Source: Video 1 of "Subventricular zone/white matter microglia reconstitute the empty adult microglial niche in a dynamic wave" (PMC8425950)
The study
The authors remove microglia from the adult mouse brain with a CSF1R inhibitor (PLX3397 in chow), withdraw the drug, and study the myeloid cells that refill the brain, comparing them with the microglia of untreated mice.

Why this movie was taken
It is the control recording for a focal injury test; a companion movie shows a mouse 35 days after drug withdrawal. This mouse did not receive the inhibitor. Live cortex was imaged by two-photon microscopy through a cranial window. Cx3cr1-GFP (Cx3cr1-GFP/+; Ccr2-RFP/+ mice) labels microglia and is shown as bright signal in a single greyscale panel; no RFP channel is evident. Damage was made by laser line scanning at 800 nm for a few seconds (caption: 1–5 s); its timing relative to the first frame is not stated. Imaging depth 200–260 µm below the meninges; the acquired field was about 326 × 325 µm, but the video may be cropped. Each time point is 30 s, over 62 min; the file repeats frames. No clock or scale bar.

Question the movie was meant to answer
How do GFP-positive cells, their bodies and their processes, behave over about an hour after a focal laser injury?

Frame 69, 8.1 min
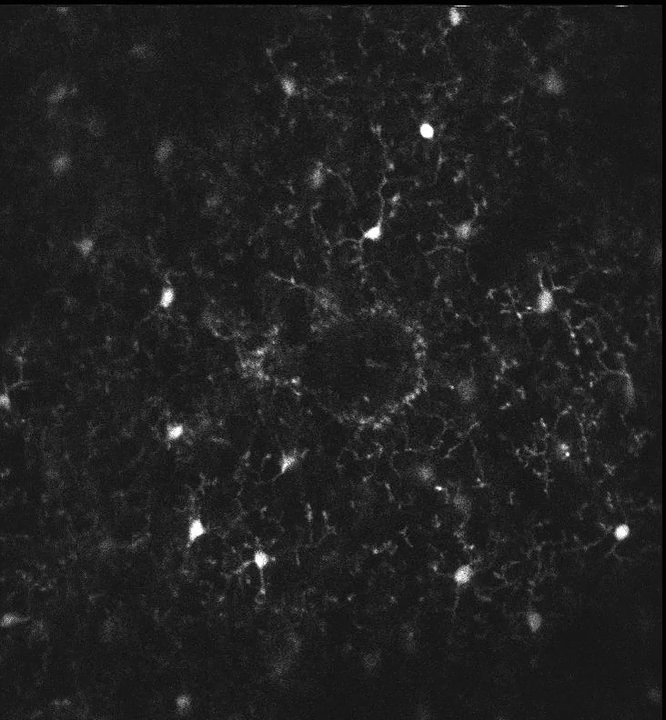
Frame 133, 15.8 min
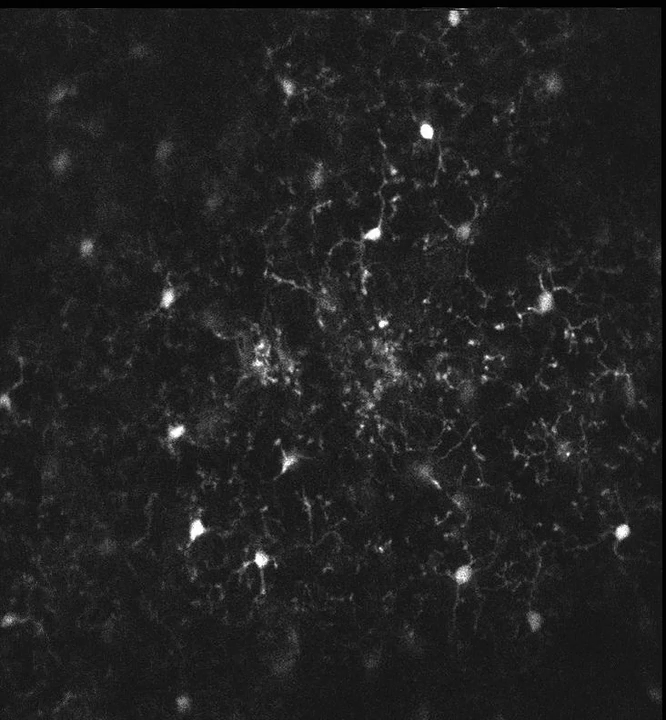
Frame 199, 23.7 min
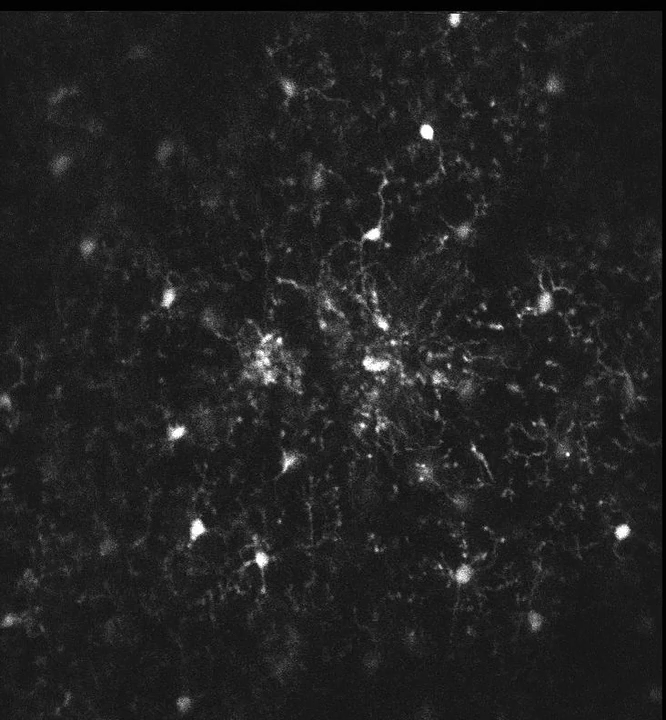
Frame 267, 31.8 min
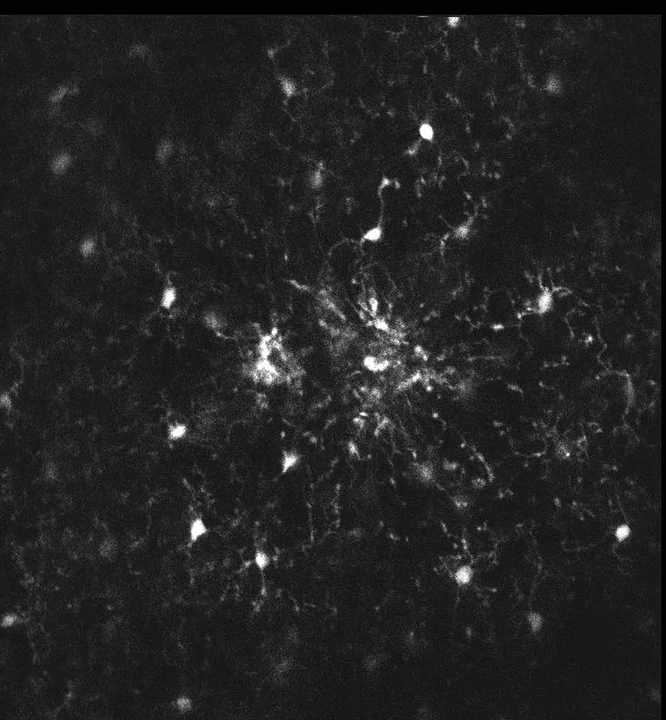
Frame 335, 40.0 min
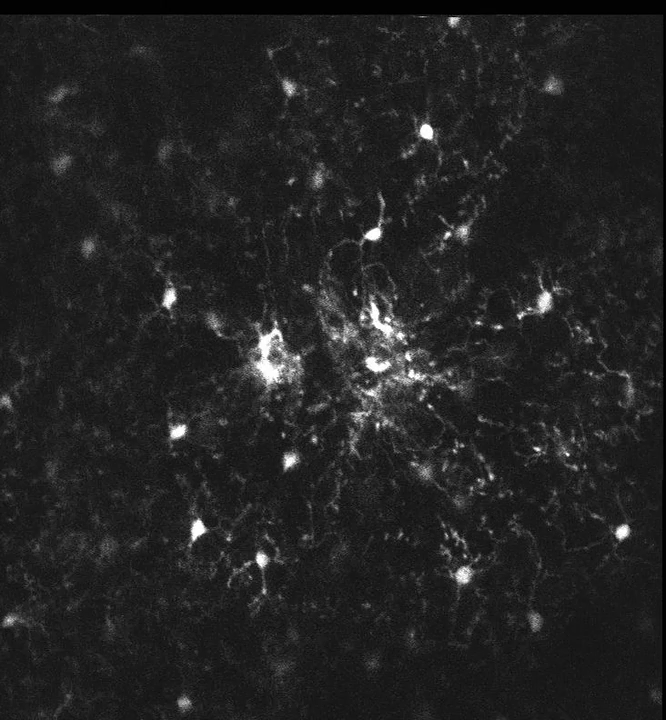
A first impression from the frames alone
One injury produces two separate process-built structures with different closing times and architectures. The focus opposite the streak becomes a dense clump by about 8 min and later a thick-walled ring. The focus on the streak closes only by 13-16 min, then forms a solid plug and mesh. The two never merge, and no obvious streak is visible at the earlier-closing focus. Inference: there were probably two laser-damaged sites, perhaps the ends or turnaround points of the scan, with different target tissue or dose. Alternatively, a cell or vessel split one attractive field into two.

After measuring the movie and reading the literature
One laser line probably made two wounds
In both movies (2 of 2 mice) microglial processes gather at two level spots instead of one, probably because the "focal" laser injury was a short horizontal scan line, although the scan record needed to prove this is not available.

What cannot be tested comes first: the laser path, dose and blanking are not recorded in anything available, so the cause below is inferred. What is seen is two gatherings of microglial processes where the paper labels one injury, in 2 of 2 movies.

In the control mouse the two foci lie 47-53 µm apart, level with each other, with gains about ten times any other peak. The left closes at about 9 min and the right at about 14-17 min. Their fronts move at similar speeds, 1.55 and 1.81 µm/min, but the right starts 2.3 times further out. The left becomes a hollow ring, the right a plug and mesh. The gap does gain some signal but remains a clear valley, so the foci stay distinct rather than isolated.

The recovery mouse shows a similar pair, 44 µm apart, within 3.3° of horizontal, near the video centre, again left first. Other details do not carry over: no ring-versus-plug contrast, processes bridging the gap, and a right front that stalls instead of closing. Only the paired layout and the left-first order are 2 of 2.

The Methods offer a likely cause. Imaging was at magnification 4; damage was "line scanning at magnification 25". If magnification is linear, the line spans 0.16 of the imaged width. The foci span 0.158 and 0.143 of the video width. An obstacle in the tissue would hardly give that twice. Whether the ends were hit harder because a resonant mirror slows there (general knowledge) is much less certain: Video 2's spacing is about 11% short, where turnarounds should lie at or beyond the line, and the control's early dim zone includes the middle. Whole-line damage with gathering at the ends is a serious alternative.

The left-right delay is unexplained. Unequal dose or depth could cause it, but in Video 2 the right site was already process-poor at time zero, so anatomy may contribute. With no known pre-injury frame, clearing cannot be shown.

Figure 9I shows both clusters in both rows but marks one "Laser Injury", and one 50 µm radius circle was measured. The passages read and the reporting form do not mention two sites. The nearest opened paper, PMC6513965, already describes a ring advancing at 1.6-2.6 µm/min on a single lesion. What is left is a methodological caution: in these two movies the "focal" injury acted as two, so a pooled recruitment curve may mix two different closures.

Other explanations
1. Whole line damaged, with processes gathering at its ends or around an obstacle. For: the main movie's early dim zone includes the middle; the Methods wording. Against: late signal is low between the foci (47 against 190-215). About 0.25; still a scan-geometry account.
2. A vessel or cell body split one attractive field. For: an unfilled dark oval at about (315,375) in the main movie. Against: no such clear oval in Video 2, where thin processes bridge the gap, yet spacing and orientation are similar. About 0.1 as sole cause; it may deepen the main movie's gap.
3. Two deliberate ablations. Against: Methods describe one "site of damage". About 0.05.
4. Drift, saturation, splicing or display. Against: checks. Under 0.02.
For the left-right delay: unequal dose, tilt or depth, or an uneven starting distribution of processes. In Video 2 the right site was already process-poor at time zero (10-15 near its centre, against a field median of 13), so the delay may partly be pre-existing anatomy. Not separable.

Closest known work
Nearest: PMC6513965 (opened). Two-photon ablation of one microglial cell; processes form a ring whose peak approaches at constant velocity, 1.6-2.6 µm/min, with a variable activation area. Same: ring, steady inward march, similar speed (1.55 and 1.81 µm/min here). Different: one parked spot, with second ablations at least 400 µm away. Left as new: only that one line injury gave two foci about 45-50 µm apart, probably a consequence of the method.
PMC4424843 (opened): an 8 x 8 pixel area scanned; single focus marked by an autofluorescent sphere of 10-15 µm.
PMC9873812 (opened): a short correction, not informative.
PMC13476746, PMC4634193, PMC7769883, PMC6916289: search results only, not opened.
Searches found no paper on paired foci from one scan line; they cover titles and abstracts only.

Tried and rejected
- Drift, repeated frames, saturation, general brightening: none makes the pair.
- Obstacle alone: similar geometry in Video 2.
- Ring versus plug as a rule: 0 of 1 in Video 2.
- Equal speed as a rule: good fits only in the main movie. Video 2 left does not fit (4.15 µm/min, R2 0.49, 7 points); Video 2 right is 1.22 µm/min and then stalls.
- Dark-zone segmentation: failed on the main movie and caught only a small patch in Video 2; not used.
- Automatic peaks split the Video 2 right focus in three, so centroids were used.
- "Gap stays at background", in my first draft: contradicted by the gap gain and withdrawn.
- "Larger cleared zone", in my first draft: narrowed to "process-poor zone", as clearing is not shown.
- Resonant-edge dose in the literature: searches gave nothing usable.

